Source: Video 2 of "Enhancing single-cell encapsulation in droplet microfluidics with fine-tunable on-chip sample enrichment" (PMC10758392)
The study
The authors built a droplet microfluidic chip with a double spiral channel that focuses cells or beads, a sample enrichment module that diverts part of the aqueous phase to a waste outlet, and a crossflow droplet generation unit. The number of serpentine units in use (4 or 5) sets the flow resistance at the waste outlet.

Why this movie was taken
It shows the droplet generation unit with a cell suspension and 5 serpentine units, as labelled on screen. The cells are probably MDA-MB-231 human breast cancer cells; the movie does not name the line. Standard conditions were 2 × 10^6 cells/mL, aqueous phase 80 µL/min, fluorinated oil 70 µL/min. Single transmitted-light view, 10× objective, no fluorescent marker. Green circles are software-detected droplets; the green number below each is the automated (YOLOv8n) cell count. Recorded at 2000 frames per second (0.5 ms apart), 0.02 ms exposure; played slowed, with many repeated frames. Channel depth 60 µm; no scale bar visible in the frames supplied. A text title covers the opening.

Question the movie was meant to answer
How are cells distributed among the droplets as they form, and how many does each droplet contain?

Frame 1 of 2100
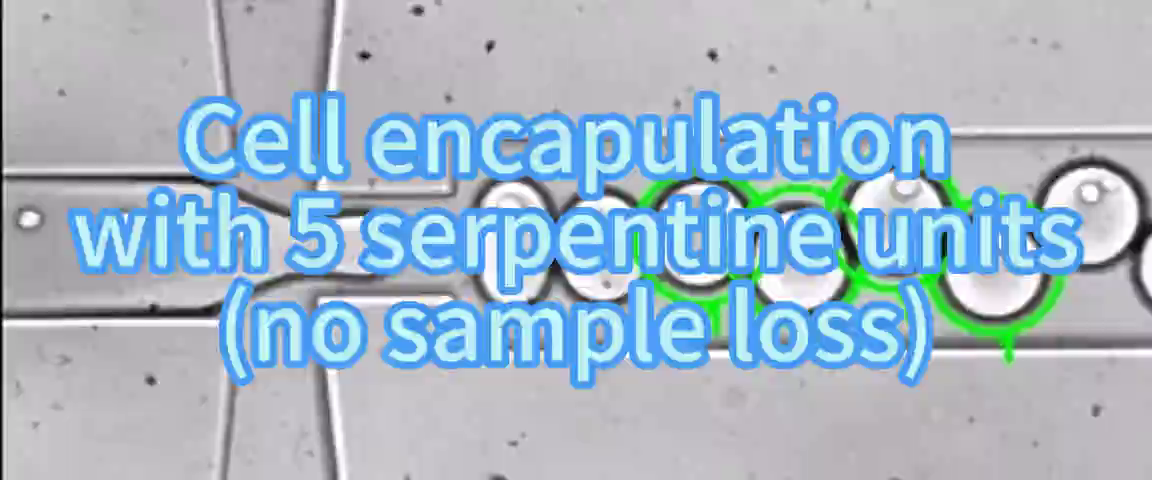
Cancer cells in suspension, probably MDA-MB-231, are being carried toward a junction where two side streams of fluorinated oil squeeze the aqueous stream and break it into droplets. Detached from any substrate, an epithelial tumour cell is rounded by its cortical actomyosin, so each cell travels as a small, nearly spherical passenger, visible because it refracts light differently from the medium.

Upstream, out of view, inertial lift and Dean drag in the double spiral should focus the cells, and the enrichment module should remove some cell-free liquid, concentrating and possibly spacing them. Randomly arriving cells would load droplets by Poisson statistics, leaving many empty and some with several. The movie tests whether focused, enriched cells do better; the title's "no sample loss" is the authors' claim, and the waste outlet is not shown.

Droplet production is already under way. One cell approaches off the channel midline, consistent with focusing, though one cell cannot prove it. The aqueous stream narrows into a thread at the junction, and closely packed droplets fill the wider channel beyond. Rounded bodies, probably cells, lie in several droplets, including the newest and one far downstream. The title hides others and the automated counts, so occupancy cannot yet be judged.

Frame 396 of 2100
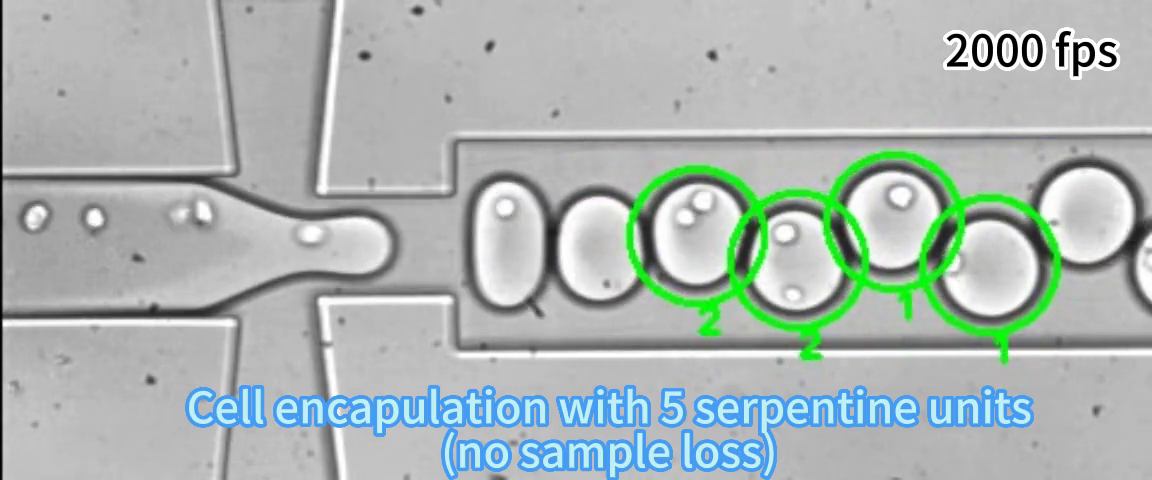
The suspension is loading droplets continuously, and most droplets carry exactly one cell. Each cell is enclosed by whichever droplet pinches off around it, so arrival spacing sets the contents: close neighbours can share a droplet and gaps leave empty ones. The seven complete droplets, from newest to oldest, hold 1, 0, 2, 2, 1, 1 and 0 cells by my reading, which agrees with the four displayed counts. Following each droplet since the title cleared, I count about 5 empties, 27 singles and 6 doublets in 38. Independent arrivals at this mean would give about 14, 14 and 11, so the cells arrive more evenly than chance. In other spiral channels, inertial lift and flow disturbances between neighbours set the spacing within a train [PMC8383763]; that is probably the cause here.

Approaching cells favour one side of the stream, supporting upstream focusing. The order is imperfect: a loose cluster, with some cells abreast, arrived shortly before and supplied the two neighbouring doublets.

The cell in the neck looks elongated, but rigid beads on the same kind of chip smear there too, so motion blur can account for much of it. Encapsulated cells look round, suggesting that they survive pinch-off without gross rupture; viability is untested here.

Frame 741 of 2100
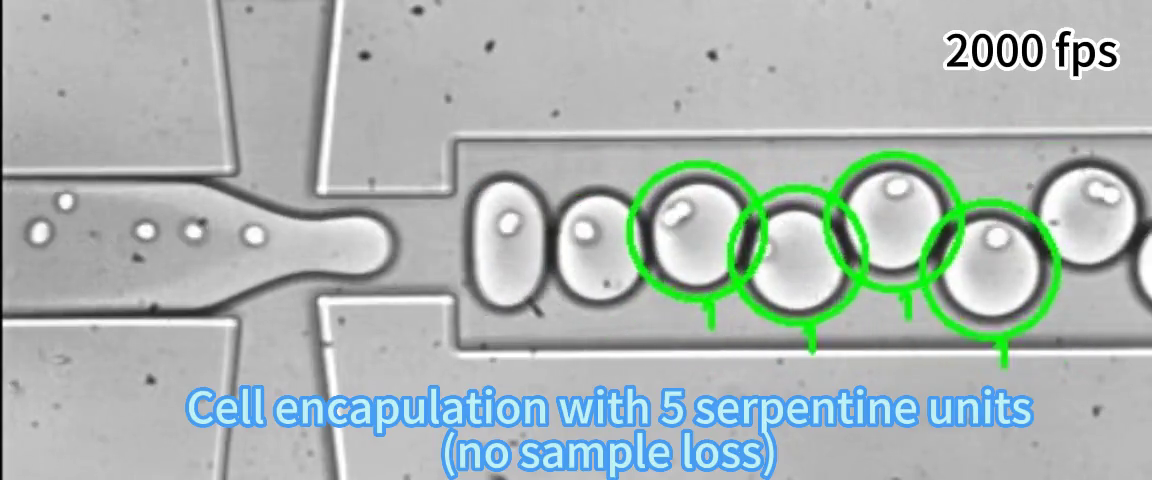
Cells are now filling every complete droplet in view. I read 1, 1, 1 or 2, 1, 1, 1 and 2 cells from newest to oldest, whereas two of seven were empty before. Over the 50 or so droplets since then, about 13 were empty, 31 held one cell, 5 held two and one held three, against about 21, 18, 8 and 3 for independent arrivals at this mean. Even spacing therefore still favours single cells, but it fails at times: the approach channel briefly ran almost bare and four consecutive empties followed, while cells arriving close together made the triplet.

Arriving cells keep much the same path as before, slightly to one side of the midline and mostly in file. Two at the rear travel nearly abreast and could become a shared droplet.

Some paired bodies touch. The software counts one two-lobed body as a single cell, and it scored another as 1 and then 2 once the pair had turned inside its droplet, so it can miss doublets depending on their orientation. These could be adhering cells, a dividing cell, cells brought together by flow inside the droplet, or cells overlapping in depth.

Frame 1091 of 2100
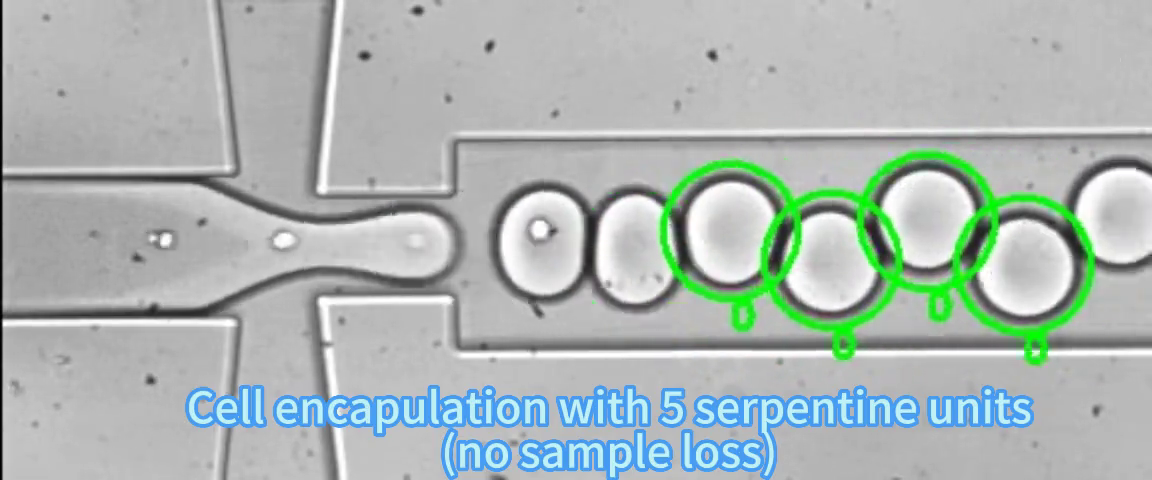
A long, even file of cells has just been interrupted. Earlier in this interval fourteen consecutive droplets each received one cell, which independent arrivals would do about once in a million tries at any given point. The cells also kept to a narrower path than before, with about half the earlier sideways scatter. Of some 50 droplets since the last note, about 10 were empty, 34 held one cell and 6 held two, against about 20, 18 and 12 by chance.

Then the file broke. From newest to oldest I now read 1, then six empty droplets; the four displayed zeros agree. The approach channel was bare shortly before, while droplets already made still held one or two cells. Droplets kept pinching off because interfacial tension and oil flow drive breakup whether or not a cell is present. At about one cell per droplet, six empties in a row has a chance of only about 0.25% at any given point, so gaps are real breaks between well-spaced trains. Trains are known to shorten and spacing to become random when cells are too dilute [PMC8383763]; settling or clumping before the chip could also cause a gap.

Cells are now returning along the same path. A faint body in the forming droplet may be an out-of-focus cell or debris.

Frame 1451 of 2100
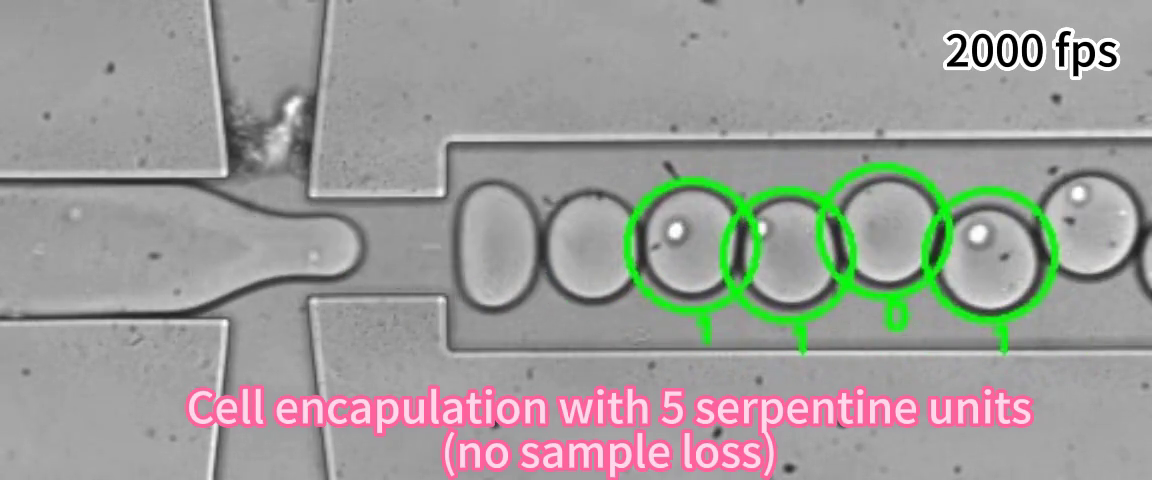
The system has changed condition: a title card between the recordings announces four serpentine units "with sample loss", and loading is now sparser. The running caption still says five units and no loss, so one label must be wrong; the new field, the card and the sparser cells favour four units. Fewer units lower the resistance at the waste outlet, so more aqueous phase should be diverted, and cells may leave with it. The approaching cells do move about a fifth more slowly, although their position off the midline could also slow them.

From newest to oldest I read 0, 0, 1, 1, 0, 1 and 1, agreeing with the four displayed counts. Across 30 consecutive droplets since the card I count 18 singles, 12 empties and no doublets. Eighteen independently placed cells would avoid sharing only about 0.14% of the time, so the cells are still spaced more evenly than chance. A fairly even file of three cells, for example, entered three separate droplets with one empty among them.

The cells run more than twice as far off the midline as in the first recording, still in a narrow path. A stationary clump, perhaps aggregated cells or debris, sits in the oil inlet on that side, yet droplets keep forming. Faint bodies in the aqueous stream may be out-of-focus cells or debris.

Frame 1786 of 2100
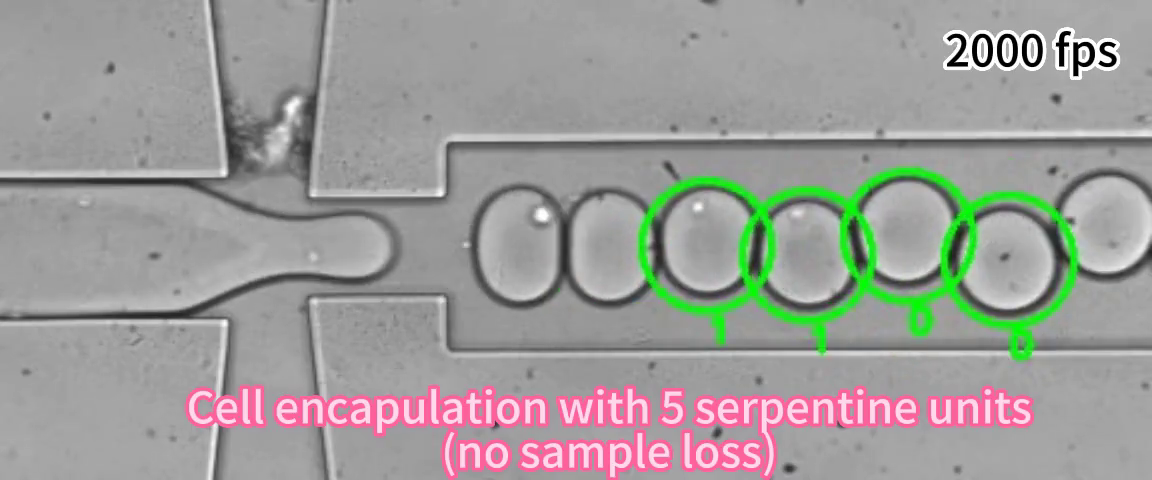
The suspension is still loading sparsely, in a train, a gap and then a pair. Five cells, spaced by about two droplet lengths, first went into alternate droplets, which shows the cells keeping their spacing even when there were too few to fill every droplet. Ten consecutive empties followed, and then a pair of cells ended the run without doublets. Over about 44 droplets since the last note I count some 31 empties, 12 singles and one doublet, or up to 16 singles if faint bodies are cells. That is near Poisson expectation at this low mean (about 32, 10 and 2), so even spacing within a train gives little overall gain here. Sparser trains are expected to be shorter [PMC8383763].

The pair, one body larger than the other, arrived close together and changed orientation as its droplet advanced. Internal circulation probably turned it, and adhesion remains possible. Two bodies of the earlier train were irregular and oblong before they reached the neck, so blur there did not shape them; they could be paired or damaged cells.

Two small, faint bodies followed the pair into separate droplets. They could be smaller cells, cells at another depth or debris. The software scored one of them 0 and later 1, and briefly gave 1 to an apparently empty droplet beside the pair. One faint spot in the neck has not moved, so it is probably fixed to the chip.

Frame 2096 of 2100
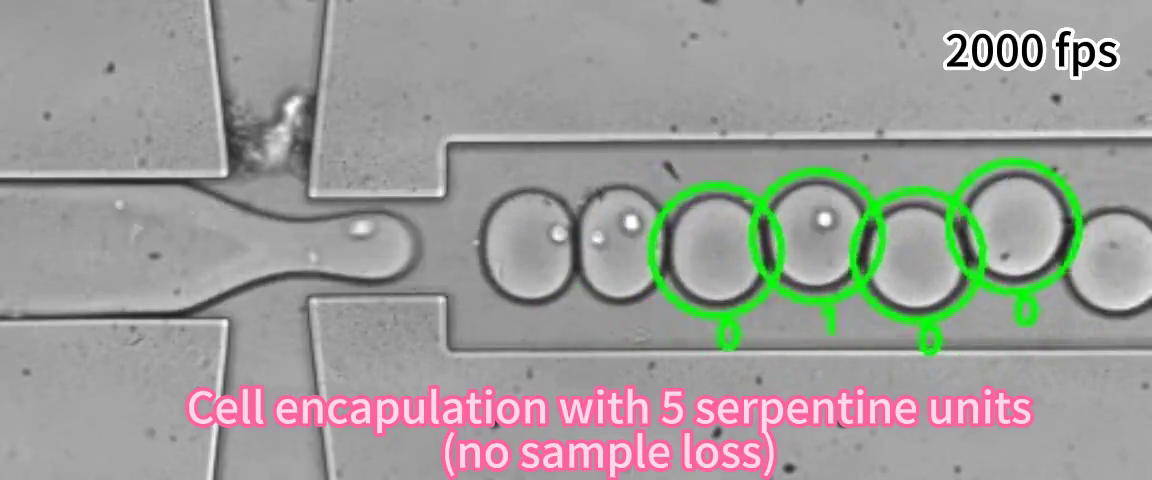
A tight train of cells has just reached the junction and is being parcelled out by its spacing. Five cells came along nearly the same off-midline path but at uneven intervals. The lead cell got its own droplet, an empty one followed, then a small cell and the larger one close behind it shared a droplet, and the last two were separated, the final one now in the forming tip. The sharing pair arrived visibly apart and remains apart, so close spacing, not adhesion, made this doublet.

Four empty droplets preceded the train. Across about 41 droplets since the last note I count 29 empties, 10 singles and two doublets, one of them a two-lobed body, which is what independent arrivals would give (about 29, 10 and 2). In this sparse recording focusing therefore sets the cells' path more reliably than their spacing, unlike the first recording, where cells were denser and mostly loaded one per droplet.

The two-lobed body was scored as one cell; if it was a touching pair, the software undercounts doublets. The new doublet is unscored.

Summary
Rounded, suspended cells, probably MDA-MB-231, ride the aqueous stream into an oil junction, and each is trapped in whichever droplet pinches off around it. Breakup is driven by oil flow and interfacial tension, so droplets form whether or not a cell arrives. There are two recordings, separated by a title card at about frames 1093-1265. The first is labelled five serpentine units, no sample loss. The card introduces the second as four units with sample loss, although its running caption still says five; the card is probably right. Each image is held for about 12 frames. About 1.7 and then 1.6 droplets form between images, or roughly 3,500 and 3,100 per second if images are 0.5 ms apart.

In the first recording most droplets held one cell, including fourteen singles in a row before about frame 900; one held three near frame 530, and six empties marked a gap at frame 1091. In the second, about 60% fewer cells arrived per image. They first loaded without sharing, then came in short trains and gaps, with a pair near frame 1786 and a five-cell train at frame 2096.

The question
Largely answered. Among 136 consecutive droplets in the first recording I count 27 empties, 91 singles, 17 doublets and one triplet, where Poisson loading at that mean (0.94) predicts about 53, 50, 23 and 9. The displayed counts give nearly the same (27 empty, 94 single, 15 with more), so single-cell loading is clearly better than random. In 113 droplets of the second I count 72 empties, 39 singles and 2 doublets (mean 0.38; Poisson about 77, 29 and 6). That advantage is modest and comes mainly from the start; frames 1786 and 2096 match Poisson proportions.

Even spacing along the stream, not just a common path across it, makes the first recording work. The fall in cell supply supports "sample loss" with four units, but the waste outlet is out of view and the input concentration of each recording is not shown.

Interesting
Four units seem to lose cells but not beads. In the companion bead movie, going from five to four units raised the displayed mean from about 0.86 to at least 1.4 beads per droplet, as enrichment should, whereas cells fell from 0.94 to 0.38. Cells vary in size and deform, so their focused band may reach the waste branch. I am confident of the contrast, not of its cause. Count cells at the waste outlet, with size-matched soft and rigid particles.

Cells travelled in trains broken by gaps (frames 741-1091, 1569-1786, 2096). Trains are known to lengthen with concentration [PMC8383763], which fits better order in the denser recording; settling or clumping could also make gaps. Test this by varying concentration at one setting, with stirring and density matching.

Some droplets held touching or two-lobed bodies (frame 741), and small, faint bodies also appeared (frames 1786, 2096). These could be adhering or dividing cells, chance overlaps, fragments or cells out of focus. My confidence in any identity is low. Nuclear, membrane and viability dyes with imaging through depth would separate them and show whether the software undercounts pairs.

